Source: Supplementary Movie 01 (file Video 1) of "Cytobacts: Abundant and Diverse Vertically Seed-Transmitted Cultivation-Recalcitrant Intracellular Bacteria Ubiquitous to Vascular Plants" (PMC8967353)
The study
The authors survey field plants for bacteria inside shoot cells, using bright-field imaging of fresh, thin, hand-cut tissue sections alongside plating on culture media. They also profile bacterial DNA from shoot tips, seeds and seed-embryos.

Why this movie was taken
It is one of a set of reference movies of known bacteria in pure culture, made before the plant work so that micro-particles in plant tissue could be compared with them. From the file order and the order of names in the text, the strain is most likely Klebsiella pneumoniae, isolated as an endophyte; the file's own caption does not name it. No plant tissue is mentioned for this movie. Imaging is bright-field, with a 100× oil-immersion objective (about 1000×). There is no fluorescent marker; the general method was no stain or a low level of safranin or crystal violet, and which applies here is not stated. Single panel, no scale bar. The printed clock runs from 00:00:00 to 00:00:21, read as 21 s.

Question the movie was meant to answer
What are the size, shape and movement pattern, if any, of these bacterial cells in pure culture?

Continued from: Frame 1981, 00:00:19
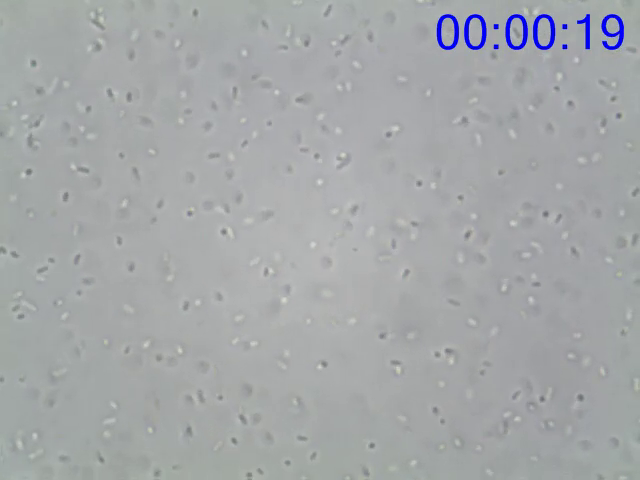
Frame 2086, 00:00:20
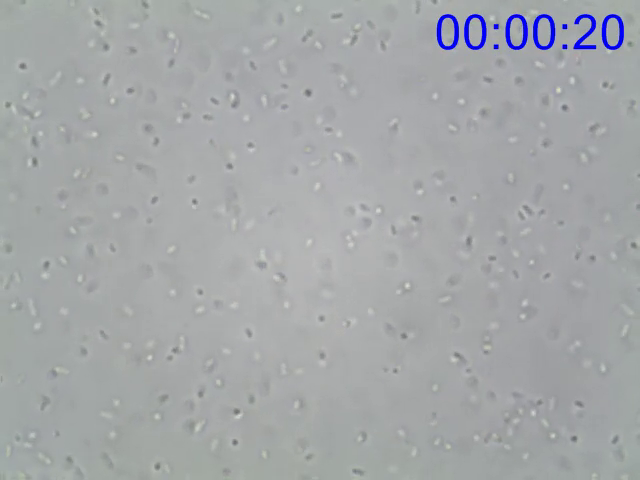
Most free cells keep tumbling without travelling. Right of centre, a dark rod stays within about a body length all second while going from oblique to long and steep, then shorter and oblique. Beside it, a row of dark cells comes together, and through the second half its members largely hold their places while turning separately. Two become nearly parallel rods, resembling new daughters, but they had just been a flat rod and a dot, so chance alignment is more likely than division.

Above them, two dark profiles stay compact at every moment I can check. One sharpens from a faint disc, then blurs again while drifting about a body length, consistent with vertical diffusion. These could be rods repeatedly caught near end-on, but very short, coccoid cells would fit as well, so my end-on reading need not cover every round profile. A few bright cells keep their places, consistent with attachment.

Below the row, a bright cell moves steadily for about two body lengths in the last half second while it turns; this may be the start of a run.

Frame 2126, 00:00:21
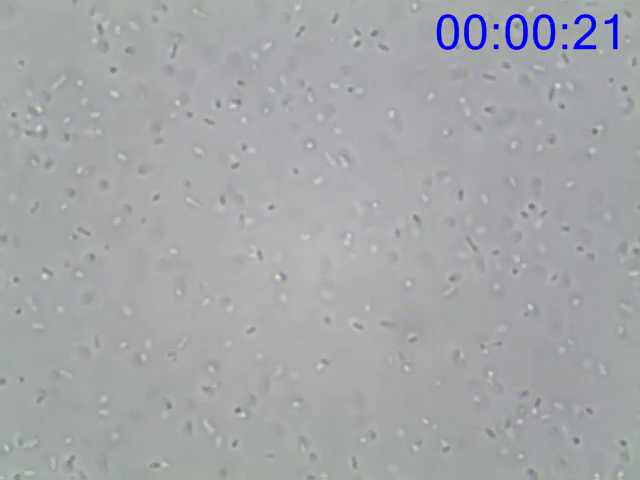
Most free cells tumble without travelling to the end, and a long dark rod right of centre shows why outline alone misleads. It begins steep and short, then swings oblique and appears nearly twice as long within this last half second, shifting less than its own length; growth is far too slow for this, so it probably tilted into the focal plane.

In the row of dark cells above it, three neighbours keep their order while turning separately. The middle one goes from oblique to flat to a compact dot, ending the near-parallel pairing that resembled new daughters. Loose contact remains possible.

Higher up, one dark profile stays compact and almost still, so it may be a coccoid cell or a rod held upright. Below the row, the bright cell that set off in the last interval keeps going the same way, making over three body lengths in eight tenths of a second, so it was a run.

Overall, the cells are mostly short rods moved by thermal motion, with some held to glass. A small minority probably swim, which the movie shows by distance and straightness but cannot explain.

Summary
The culture is a suspension of short, mostly single rods, probably Klebsiella pneumoniae, with about twenty cells in the field held at a surface, probably the glass. Most free cells are knocked about and turned by water molecules. Throughout 00–21 s their spread grew in proportion to time, reaching about three-quarters of a body length (root mean square) in one second, with almost no memory of direction, as expected for Brownian motion. Outlines switched between rod and dot as cells tilted. At 09 s, neighbouring free cells changed contrast in opposite directions, consistent with vertical diffusion.

A small minority did not fit. In most intervals where focus was steady, one or two cells travelled three to five body lengths in 0.8 s along a nearly straight path, turning end over end, while neighbours stayed behind. They are probably swimming.

Attached cells kept their places: some pivoted while others barely turned. Between about 12 and 18 s, the focal plane moved to their layer, past it, back, and into the liquid again. They changed from bright to dark to blurred discs and back without detaching or swelling. A few double-length or notched rods suggest division stages, but no cell was seen to divide.

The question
Shape is clear: mainly short, straight rods, about two to three times as long as wide in sharp focus (16–17 s), plus some double-length units and compact profiles. Many compact profiles are rods seen end-on (04 and 10 s), but some may be coccoid (20–21 s). Absolute size cannot be measured without a scale bar. If the cells diffuse as bare rods in water at room temperature and the clock is true, their Brownian spread implies a length of very roughly 1.5 µm.

Movement is of two kinds. Nearly all free cells jitter and tumble, which fits Klebsiella, known to lack flagella (PMC2453333). About seventeen of some two thousand tracks, roughly one in a hundred, are directed runs at about 4–6 body lengths per second (clearest at 00–01, 06–07, 11, 16–17 and 20–21 s). Simulated random walks linked in the same way did not travel that far, and another of the paper's culture movies shows widespread directed motion by the same measure. The movie cannot identify the species, show flagella, or say whether the runners belong to the strain.

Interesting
First, a few cells swim in a population that otherwise only diffuses. They also turn about three times faster than other cells. The strain may express motility in few cells, a second organism may be present, or the strain may not be Klebsiella. I am confident of the runs, not of their cause. Restreaking to single colonies, flagellar staining, a soft-agar motility test and sequencing would separate these.

Second, some surface-held cells pivot while others stay rigid. A rod toward the upper left swings widely about one place (05, 08, 14 and 18–19 s), while an oblique rod just right of centre holds place and angle from 00 to 21 s. This could reflect one-pole versus whole-length adhesion by fimbriae or capsule. I am confident of attachment, but not of its cause. Comparing clean and coated glass, with capsule and fimbrial stains, would test it. Holding still for one second is not enough: a cell rocking in place at 06 s had left the surface layer by 09 s.

Third, tiny fixed specks share the attached cells' layer (14–17 s). Residue is most likely; cell debris or secreted material is possible. Sterile-medium blanks, washed cells, DNA and membrane stains, and electron microscopy would help separate these.

